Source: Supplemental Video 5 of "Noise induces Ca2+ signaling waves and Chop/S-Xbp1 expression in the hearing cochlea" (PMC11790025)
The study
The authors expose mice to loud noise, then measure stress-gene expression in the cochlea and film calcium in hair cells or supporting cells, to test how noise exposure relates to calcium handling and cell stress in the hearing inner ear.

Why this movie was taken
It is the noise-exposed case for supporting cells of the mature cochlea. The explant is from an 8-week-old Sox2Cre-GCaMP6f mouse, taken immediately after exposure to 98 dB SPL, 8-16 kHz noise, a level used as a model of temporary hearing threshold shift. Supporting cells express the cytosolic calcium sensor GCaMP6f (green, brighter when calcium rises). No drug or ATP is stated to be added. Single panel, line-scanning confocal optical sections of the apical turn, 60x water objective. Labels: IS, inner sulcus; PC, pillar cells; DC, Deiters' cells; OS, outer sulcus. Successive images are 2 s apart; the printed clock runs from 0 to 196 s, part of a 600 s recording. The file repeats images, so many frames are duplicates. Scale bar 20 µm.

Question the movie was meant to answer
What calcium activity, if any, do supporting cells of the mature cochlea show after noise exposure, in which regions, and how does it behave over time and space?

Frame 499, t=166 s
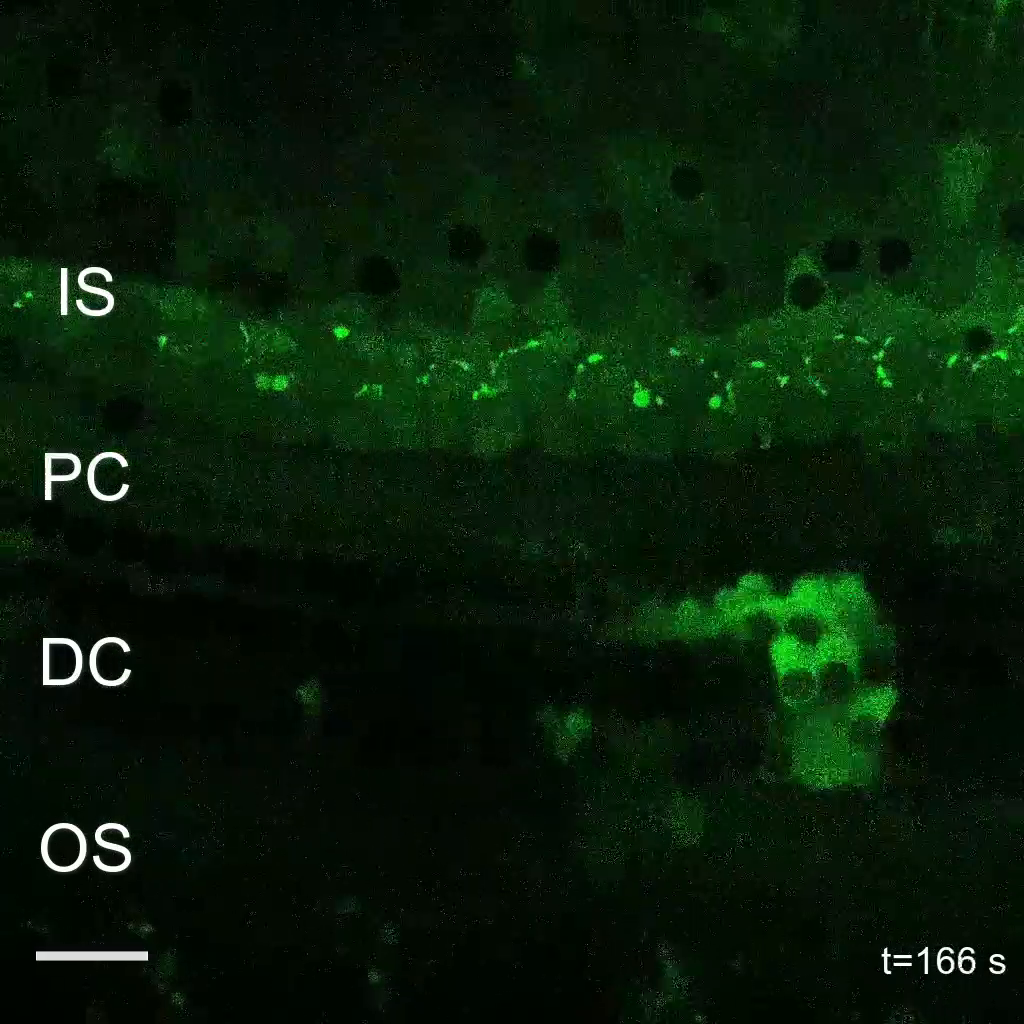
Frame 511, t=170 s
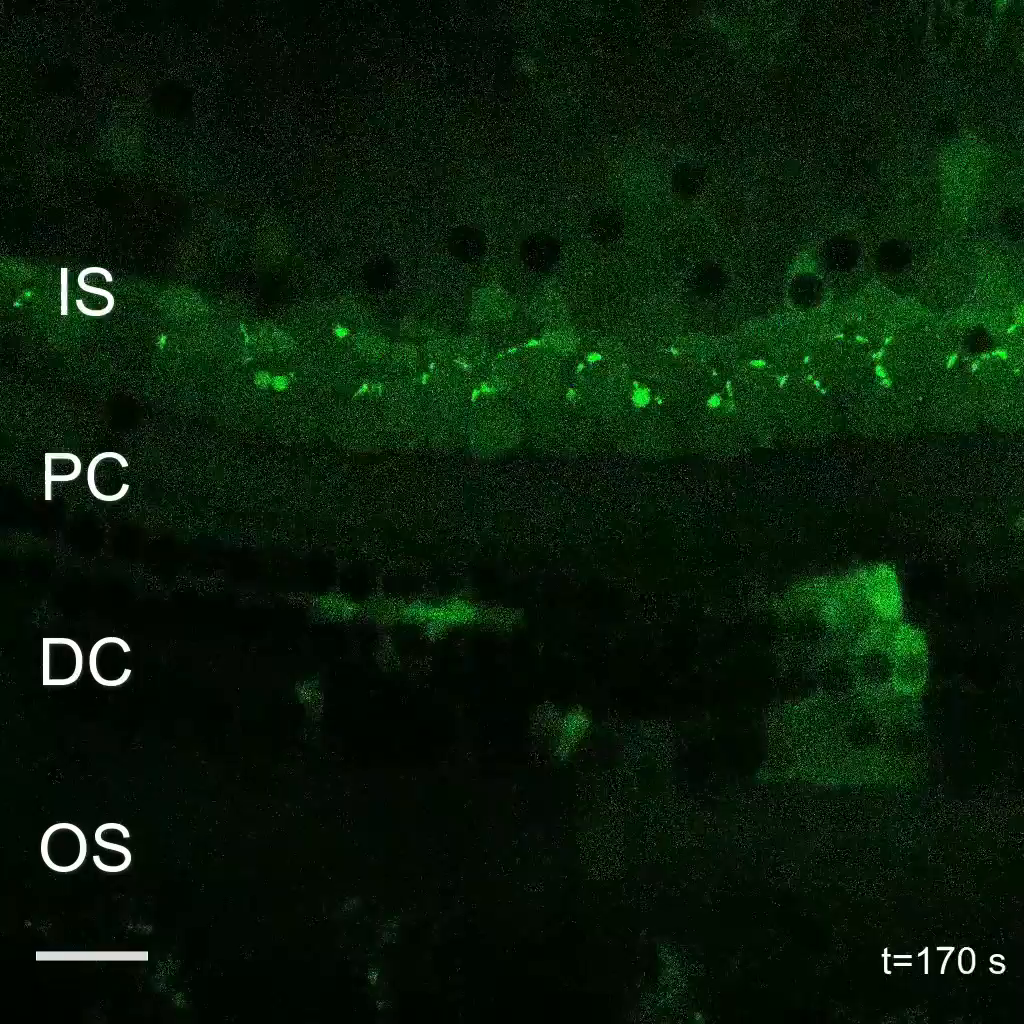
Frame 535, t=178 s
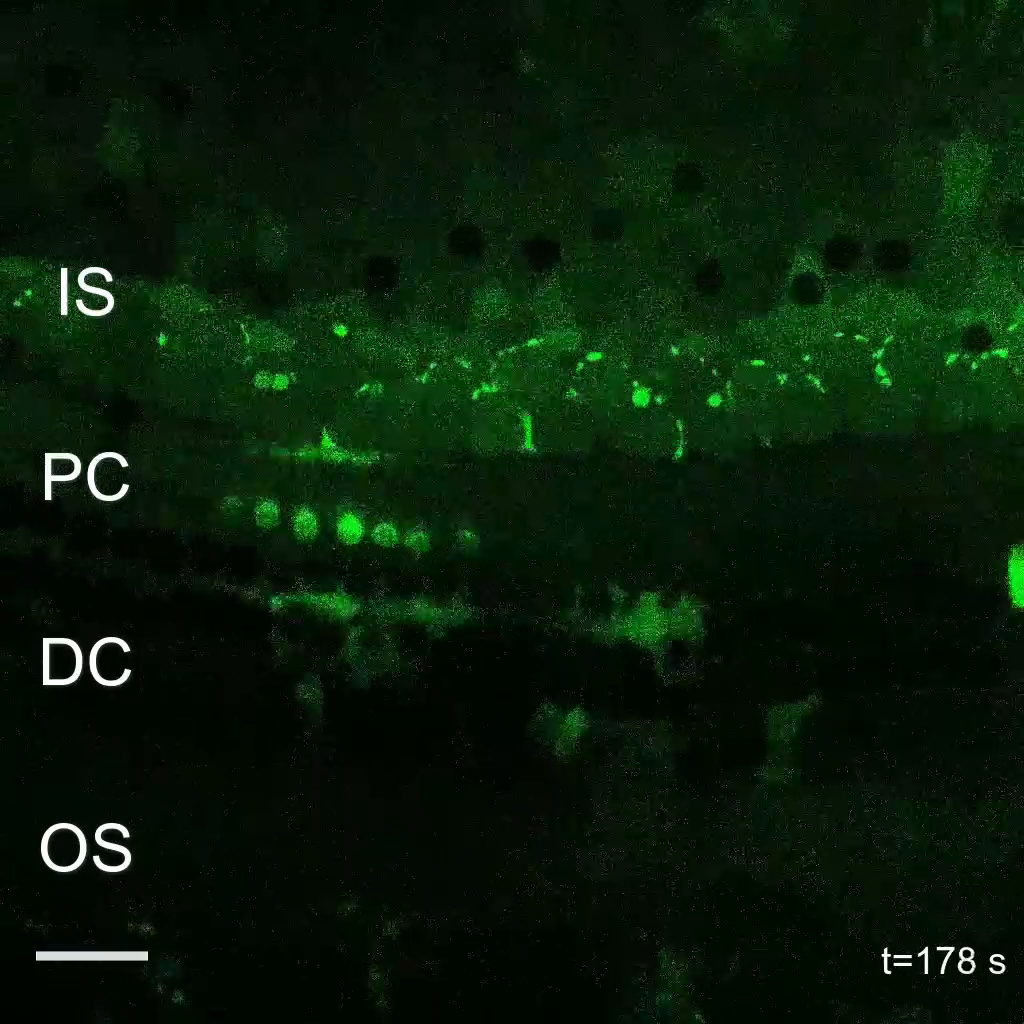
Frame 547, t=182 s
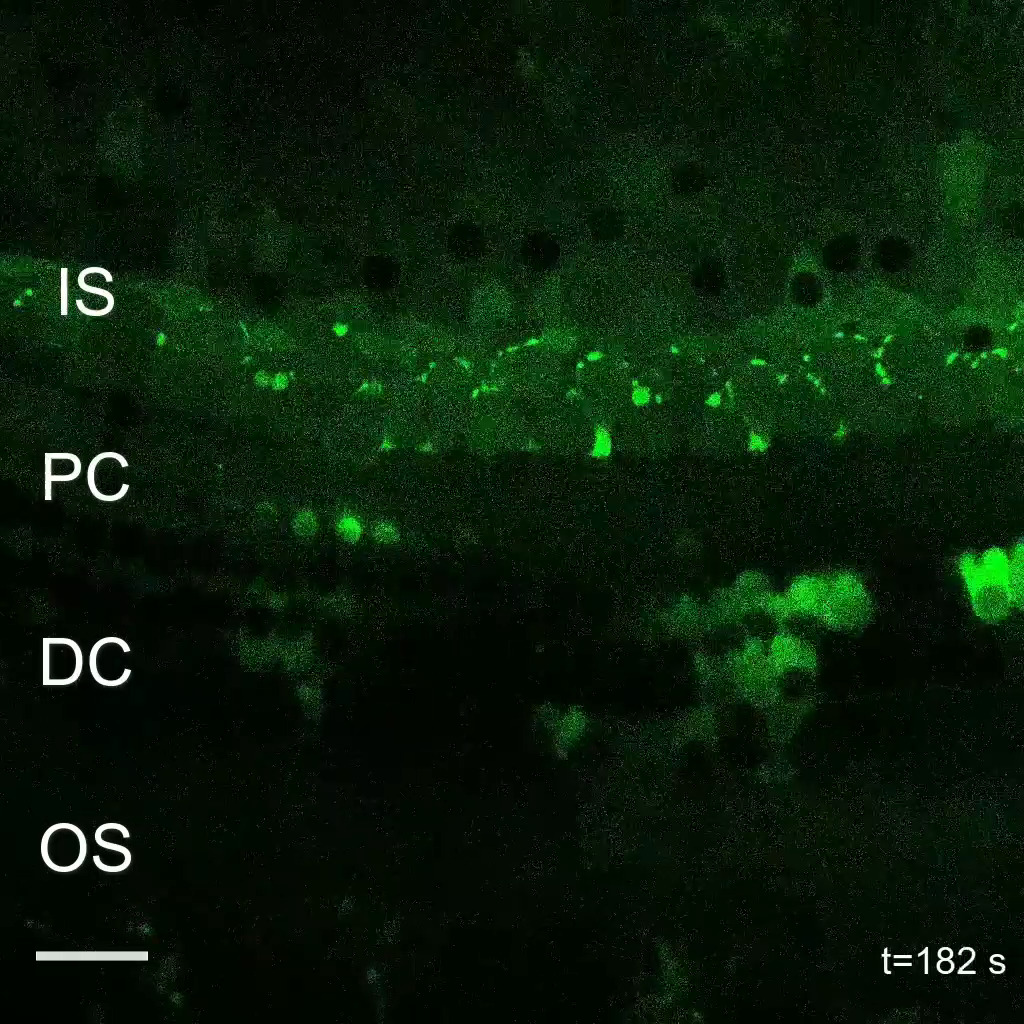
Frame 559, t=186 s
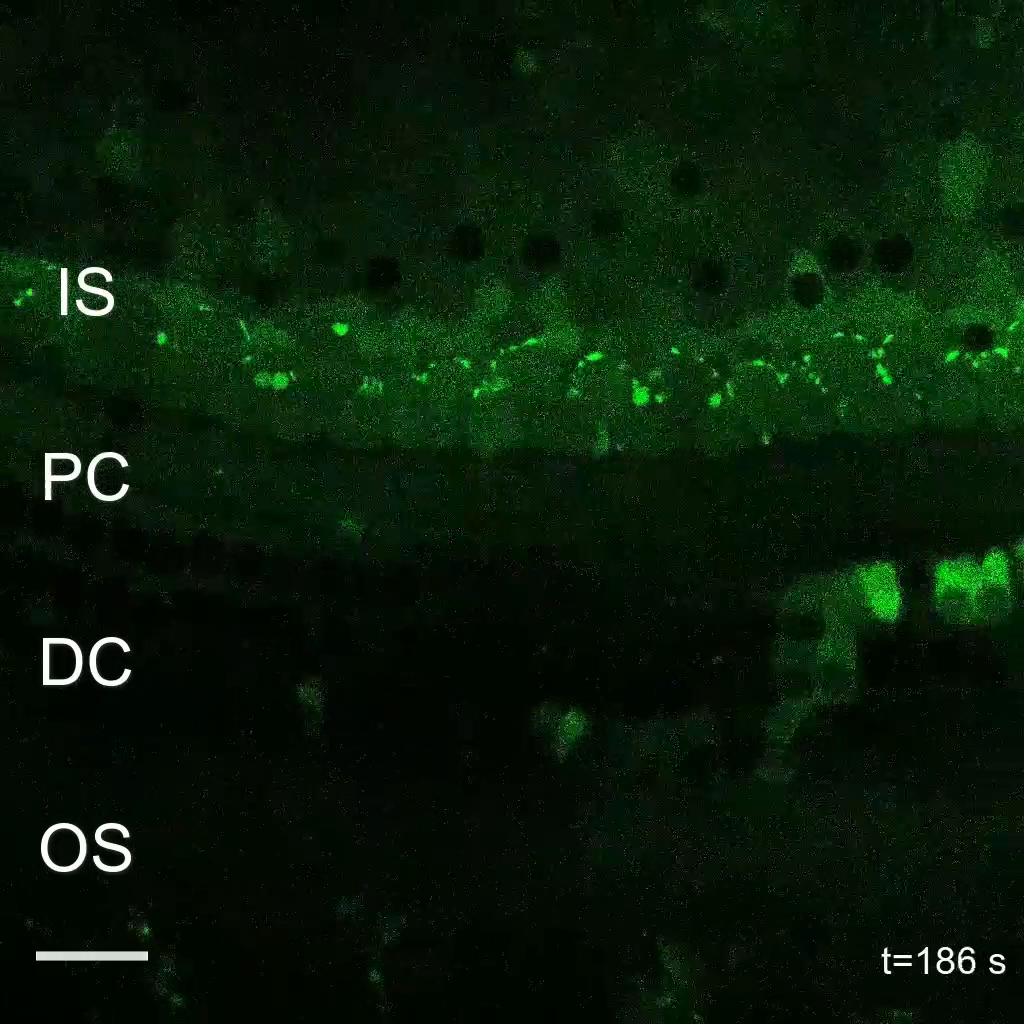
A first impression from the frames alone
Pillar row responds like a decaying patch while the Deiters' sheet carries a regenerating front. Seen at 172-186 s: the first outer pillar profile to light becomes the brightest and is the last to clear, and the row shrinks from both ends toward it. Over the same period the Deiters' cells have their newest cells brightest and older ones dimming behind. At 104-114 s the first pillar cell and its bright inner neighbour also outlast most others, although the far end of that row persists too, so the pattern is not pure. Inference: pillar cells may mostly receive a graded signal (local IP3 or ATP), while Deiters' cells renew it. That would be a cell-type difference in propagation mode within one coupled epithelium.

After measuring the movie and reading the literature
Fading and travelling signals in cochlear pillar cells
In one calcium event pillar cells lit as a patch that faded with distance, but in another they carried a travelling wave and Deiters' cells once showed a fading patch too, so one recording does not establish a difference between the two cell types.

The cause cannot be tested here: no blockers, one focal plane, one cochlea. What can be tested is whether pillar and Deiters' cells show different spatial behaviour.

The reader saw something real at 172-186 s. Seven outer pillar cells light as a patch. Peak falls from 173 at the centre to about 40 at 21-22 µm, and the centre cell stays above half-maximum for 9.1 s against 4-5 s in the outer cells. The gradient survives removal of the centre, four ROI sizes and division by each cell's 106-s response. Deiters' cells on the right meanwhile carry an ordered front at 6.3 µm/s.

As a rule about cell types this fails. The two-sided, narrowing pillar patch occurs in 1 of 4 measured events. At 107-118 s the pillar row carries an ordered front at 6.2 µm/s. At 158 s eleven pillars light within one image with no relation between peak and distance (rho 0.07). Conversely, first-row Deiters' cells at 138-142 s form a patch that fades on both sides over about 23 µm, and this survives normalisation. Both of the reader's refutation tests are met in at least one event. 'The first pillar' was in fact two, lighting one image after nearby Deiters' spots.

Some results go the other way. The pillar front at 107-118 s loses amplitude, and comparing each cell with its own 158-s response does not remove the loss (rho -0.83, six cells). The late Deiters' front grows even against the previous front in the same places (rho 0.88). The Deiters' patch beside the pillar patch is not clearly graded (p=0.53). I had thought a tilted optical plane might account for the contrast, since signals fall left to right in pillars and rise in Deiters' cells; these ratios show tilt alone is not enough. A weaker bias, pillars mostly decremental and Deiters' cells capable of both, remains open at about 20%. It is confounded with position, because both Deiters' fronts are on the right and the clearly graded Deiters' patch is on the left.

The paper reports waves across all supporting cell types and pools its measurements. Nearest prior work shows waves running both ways along adult pillar cells at about 8 µm/s (PMC5154517), and adult fast waves at 6.5-7.2 µm/s (PMC6312409). None of the three other movies opened contains a usable event. The ordinary account, known fast waves with event-dependent shape, stays preferred at about 65%.

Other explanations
1. Real cell-type bias in propagation (pillars graded, Deiters' cells able to renew): about 20%, raised after a check. For: graded pillar peaks in 2 of 4 events clearly and 1 suggestively; the distal pillar decline and the Deiters' growth both survive within-position ratios. Against: graded Deiters' patch at 138-142 s; distance-independent pillar peaks at 158 s; ordered pillar front. Both of the reader's refutation criteria are met by at least one event, though the reference event used for each ratio may itself vary with distance.
2. Pillar patch imposed across rows by a local Deiters' or inner-pillar source: about 10% as a separate mechanism. For: Deiters' spots one image earlier at matching positions. Against: no match at 170 or 176 s, and at 150-156 s pillars 390 and 422 light before Deiters' cells, so direction is not fixed.
3. Display, saturation or focus artefact: about 5% for the 172-186 s pillar decay (two-sided, saturation at most 2%, ratio keeps it). More likely as a part of the left-right trends, which I first credited to tilt alone; a check does not support tilt alone.

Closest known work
PMC5154517 (opened, passages): nearest. Adult gerbil explant; sound or outer-hair-cell damage starts waves that run both ways along the pillar row, about 8 µm/s and 70-80 µm, blocked by carbenoxolone or apyrase. Same: adult pillar-row propagation at similar speed. Differs: no pillar/Deiters' comparison in the passages read.
PMC6312409 (opened, passages): adult mouse; fast damage-linked waves at 6.5-7.2 µm/s over about 100 µm, and slow 1-3 µm/s Deiters'/inner-sulcus waves 'without diminution of amplitude', connexin-blocker sensitive. Same: fast speed. Differs: the undiminished waves are slow; the front here is 3.8-6.3 µm/s.
PMC10313773 (opened, passages): TRPA1 current in Deiters' but not pillar cells; a cell-type difference of another kind.
PMC3408374 (opened, passages): ATP-induced ATP release model of regenerative waves.
PMC10342047 (abstract listing only): Deiters' cell coupling.
Left as new: only the per-cell amplitude and width profiles of single events.

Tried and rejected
Tilt as a sufficient explanation: rejected after same-position ratios kept the pillar decline (A/D rho -0.83) and the Deiters' growth (E/D rho 0.88). 
Pillar row 157-686 px at 106 s: rho -0.92, set aside as the main test because two cells nearest the origin had 23% and 66% saturated pixels; the distal part (from 353) has at most 2% and still declines.
Fixed-threshold durations: replaced by half-maximum widths. Distal pillar widths do not clearly fall (rho -0.55, p=0.098).
Deiters' 104-112 s: no clear gradient (rho -0.53, p=0.094, 11 bins). Deiters' 170-174 s: none (rho -0.05, 5 bins). Pillar 138-142 s: p=0.19 raw and as a ratio.
Earlier statement that newest pillars were brightest from 112 s: wrong, it holds from 114 s.
Block detector: up to 511 active blocks in the main movie, at most 19 in Video 4, so Video 4 offers no comparable wave.

